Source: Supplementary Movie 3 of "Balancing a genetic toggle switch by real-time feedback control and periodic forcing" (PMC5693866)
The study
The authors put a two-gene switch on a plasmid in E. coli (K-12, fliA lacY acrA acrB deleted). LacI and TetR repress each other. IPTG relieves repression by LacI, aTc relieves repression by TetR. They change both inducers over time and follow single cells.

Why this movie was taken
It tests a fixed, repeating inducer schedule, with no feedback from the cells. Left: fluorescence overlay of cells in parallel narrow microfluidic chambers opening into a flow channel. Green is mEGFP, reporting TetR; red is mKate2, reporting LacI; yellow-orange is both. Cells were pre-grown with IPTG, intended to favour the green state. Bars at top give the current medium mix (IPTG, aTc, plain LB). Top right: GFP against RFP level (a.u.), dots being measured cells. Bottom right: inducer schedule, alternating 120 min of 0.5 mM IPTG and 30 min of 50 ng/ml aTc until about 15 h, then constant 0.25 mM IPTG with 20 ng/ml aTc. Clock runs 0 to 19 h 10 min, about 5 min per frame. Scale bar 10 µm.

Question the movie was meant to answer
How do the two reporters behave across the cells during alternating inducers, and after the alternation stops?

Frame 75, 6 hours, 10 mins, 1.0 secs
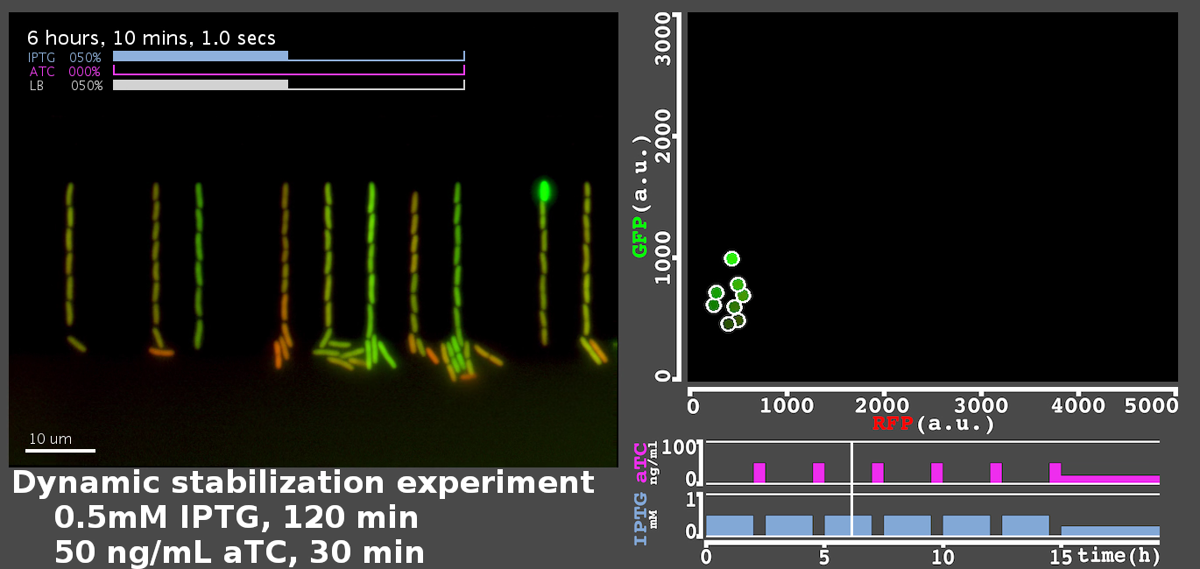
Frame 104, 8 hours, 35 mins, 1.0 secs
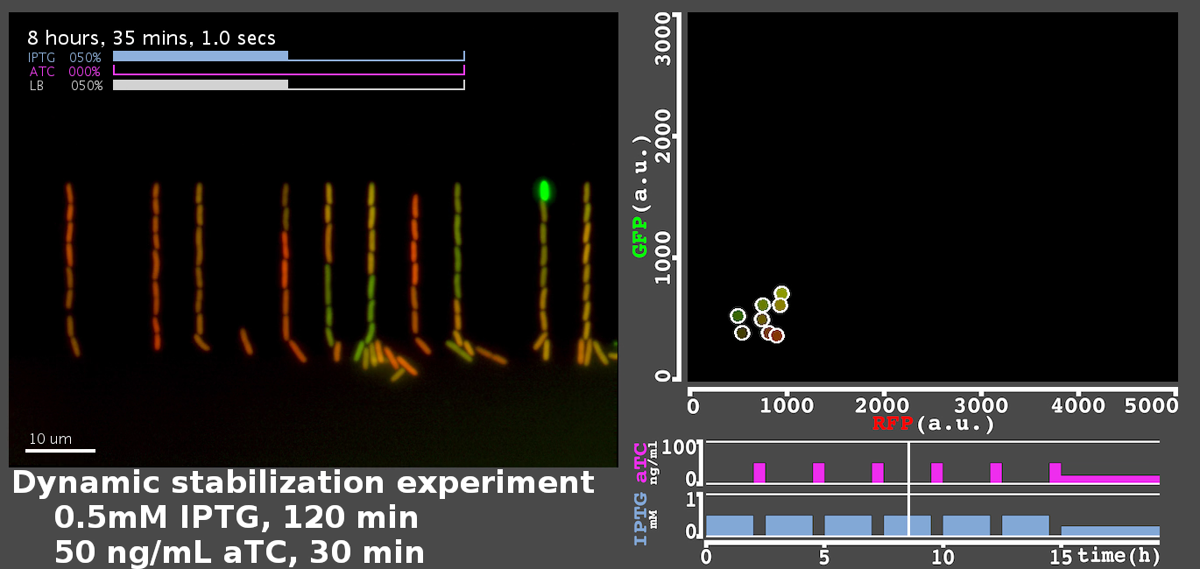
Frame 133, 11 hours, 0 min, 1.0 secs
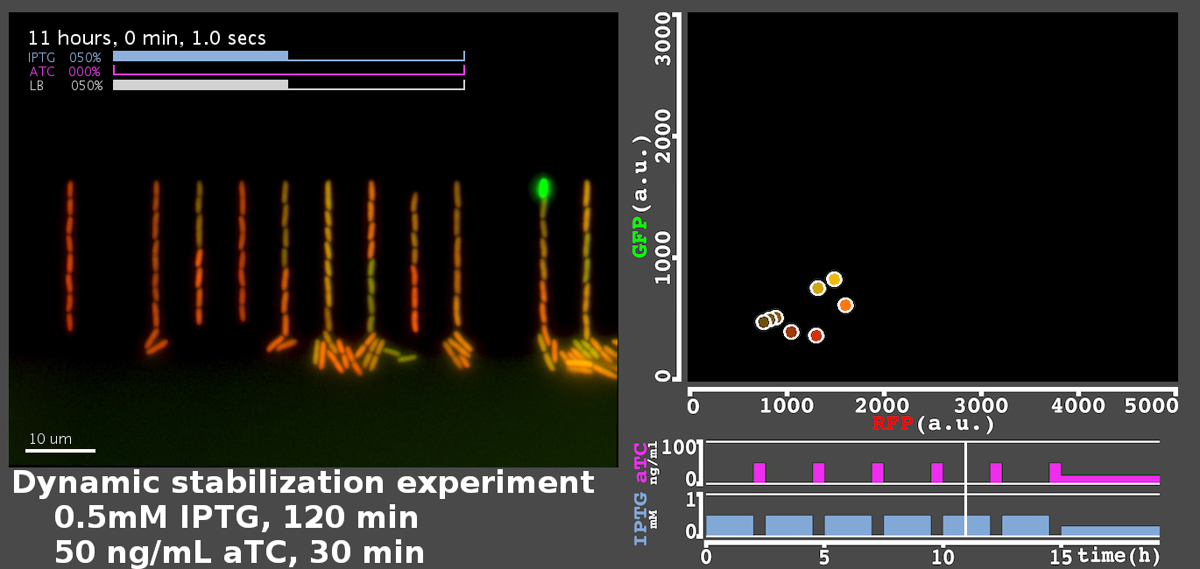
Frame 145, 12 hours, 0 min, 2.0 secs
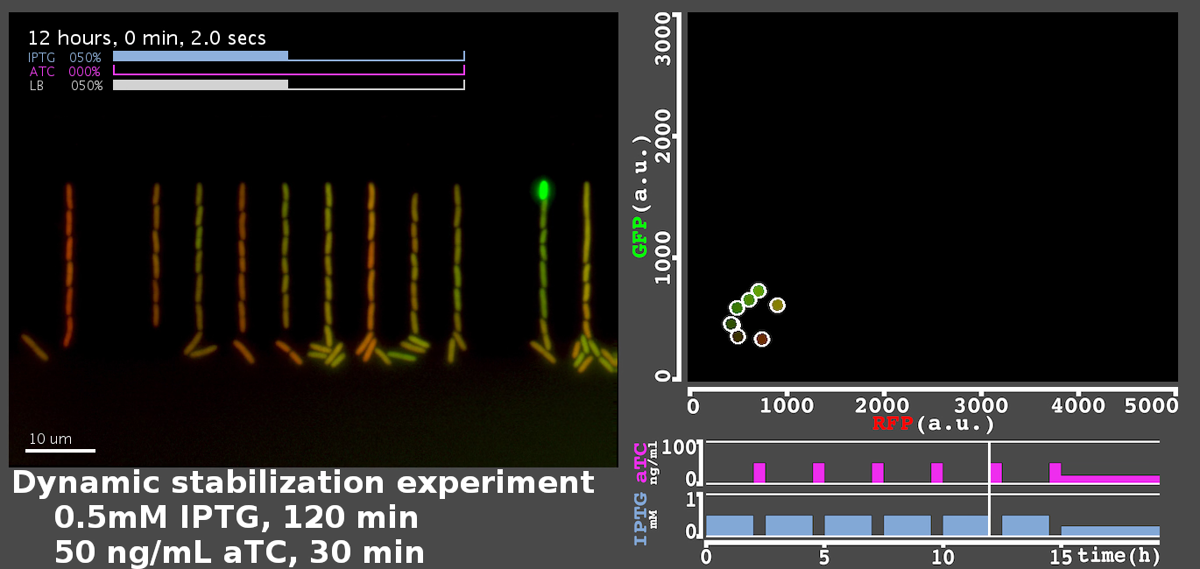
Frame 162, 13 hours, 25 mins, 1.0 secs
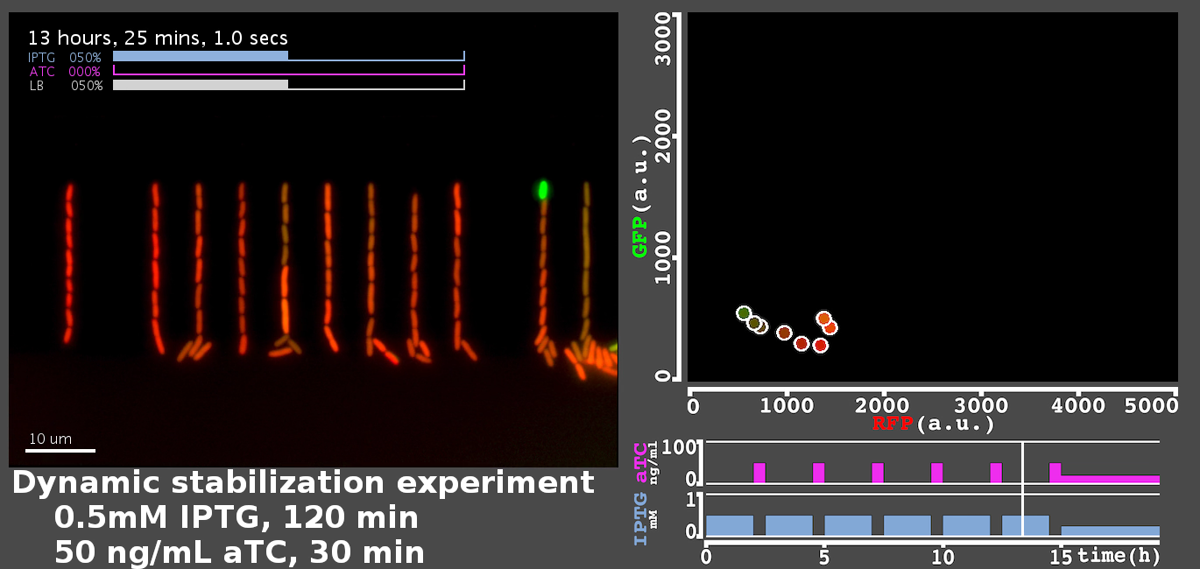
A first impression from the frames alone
The switch needs about four cycles to settle, much longer than protein dilution can account for. Frames: peak mKate2 after each aTc pulse rises cycle by cycle (about 430, 550, 950, 1,680) and then levels off (about 1,570), while the mEGFP restored before each pulse falls (about 2,600, 1,170, 930, 750 for the brightest cell). Established knowledge: with a doubling time of 35-40 min, one 150-min cycle is about four doublings, so passive carry-over of stable protein should shrink to roughly 6% per cycle. Inference: memory between cycles is much stronger than dilution allows. The periodically driven switch may be relaxing slowly near its unstable middle state (critical slowing). Otherwise something else must carry the memory, such as retained aTc without AcrAB or a slow change in plasmid copy number. The relaxation rate would directly measure how close the schedule is to the dividing line between states.

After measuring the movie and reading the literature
Slow settling fits the toggle's own feedback
Under repeated inducer pulses the bacteria drift from green towards red over several cycles, more slowly than simple dilution predicts; the authors' own model, with nothing slower than growth and inducer washout, also approaches slowly, and their figures already plot most of this.

Cells carrying a LacI/TetR toggle received 120 min IPTG and 30 min aTc in turn. The first reader saw mKate2 peaks rise and then level, and argued that memory between cycles exceeds dilution.

What could not be tested comes first: delivered inducer, plasmid copy number, red-side starts and identified-cell return maps are unavailable. The cause is inferred.

Seen: the climb is real in this one movie. Lane red peaks rise from pulse 1 to 2 and 2 to 3 in 7 of 7 lanes, and from 3 to 4 in 6 of 7. Dot medians are 154, 435, 758, 1301, 1189. Settling is not seen. Pre-pulse red rises from pulse 4 to 5 in 7 of 7 lanes and the peak rises in 6 of 7; only the dot peak looks flat. Division period is steady at 35-40 min.

Movie 4, with 180 min IPTG, is on its cycle after one pulse: 645, 645, 492, 492, and lane peaks rise from pulse 1 to 4 in only 3 of 10 lanes. Effects common to all runs would have to spare it. This is one movie against one.

Computed: the authors' equations and parameters, with 42-min dilution, mutual repression and inducer exchange, give per-cycle memory 0.76 for 120/30 and 0.22 for 180/30, against dilution 0.08 and 0.03. Cutting LacI repression of TetR makes settling take two pulses. Fast aTc efflux lowers memory to 0.30, so retention matters but works through the loop. Dilution alone fails, as the reader said; a further carrier is not required.

Against this reading: nominal parameters undershoot the later climb and fit neither movie's first peak. Movie 3's first response is 92-420 in 7 dots, against 430-861 in 9 Movie 4 dots (p = 0.0002), and Fig. 4a at the same nominal schedule responds strongly. A weak first dose would delay the model by a cycle; adding slightly less effective IPTG comes close to the climb. Both are my adjustments. Delivery drift is not excluded, and early GFP is unreliable.

The paper already plots the gradual approach (Fig. 4a), its model (Fig. 4b), rapid 180/30 settling (Fig. 4f) and dependence on schedule (Supplementary Fig. 9), and explains that the circuit is slower than the forcing. It does not, in what I read, compute memory or name critical slowing. PMC4547091 treats toggle resilience near a bifurcation under constant inducer. This is an ordinary, largely reported consequence of bistable feedback.

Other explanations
1) Slow aTc washout: a contributor. The model's efflux is 0.02/min (half-life 35 min); fast efflux lowers the 120/30 memory from 0.76 to 0.30, so retention matters a good deal. It does not carry memory alone: with retention kept but the LacI arm cut, settling takes two pulses. acrAB+ test not available. 
2) Delivery fault or drift: not excluded. Weak pulse 1 about 50%; a steady dose drift as the main cause about 15%. Pulse 1 gives 92-420 in 7 Movie 3 dots and 430-861 in 9 Movie 4 dots, no overlap (p = 0.0002), with similar median reporters beforehand (about 100 RFP, 1400 GFP). Fig. 4a, same nominal schedule, shows RFP/GFP about 0.7 after pulse 1 by eye; Movie 3 shows about 0.07 background-subtracted from dots, about 0.15 from overlay. The bars show commands, not delivery. 
3) Growth change: not supported (13 of 13 lanes at 35-40 min), within 5-min sampling. 
4) Plasmid copy-number change: untested, about 5%; RFP rises while GFP falls, and Movie 4 lacks the drift. 
5) Display scaling or bleaching: unlikely for red, where dots and pixels broadly agree; early green is in doubt.

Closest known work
Nearest: PMC5693866 (source, opened): same schedule, plots the multi-cycle transient, reproduces it by model and explains it by a time-averaged attractor. Left as new: only the per-cycle memory number computed from its model, the comparison with dilution, and the note that Movie 3 has not settled. 
PMC4547091 (opened, passages): yeast toggle, less resilient as the basin of attraction shrinks near a bifurcation; same idea of closeness to the boundary, but constant inducers and switching fractions, not return rate under periodic forcing. 
Abstract openings only: PMC13507123 (critical slowing in an Arabidopsis bistable switch), PMC4109741 (theory of transients in a time-dependent toggle), PMC6783536 (theory of transient hysteresis). 
From memory, a lead only: averaged-toggle theory by Fiore, di Bernardo and colleagues; not returned by searches.

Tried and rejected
Inducer-bar thresholding failed (zeros); pulse times come from the stated schedule. Connected-component dots merged and were replaced by ring matching. Flow-channel background showed flicker and no inducer signature, so delivery was neither confirmed nor refuted. A per-cell return-map slope was not fitted (no identities, five pulses). Growth slowdown rejected. The one cell starting red (1 of 1; RFP 1527, 752, 274 at 0, 40, 80 min in IPTG) lost RFP at or above dilution rate; it precedes any pulse, so it does not test cycle memory, but it gives no sign of a stable red carry-over.

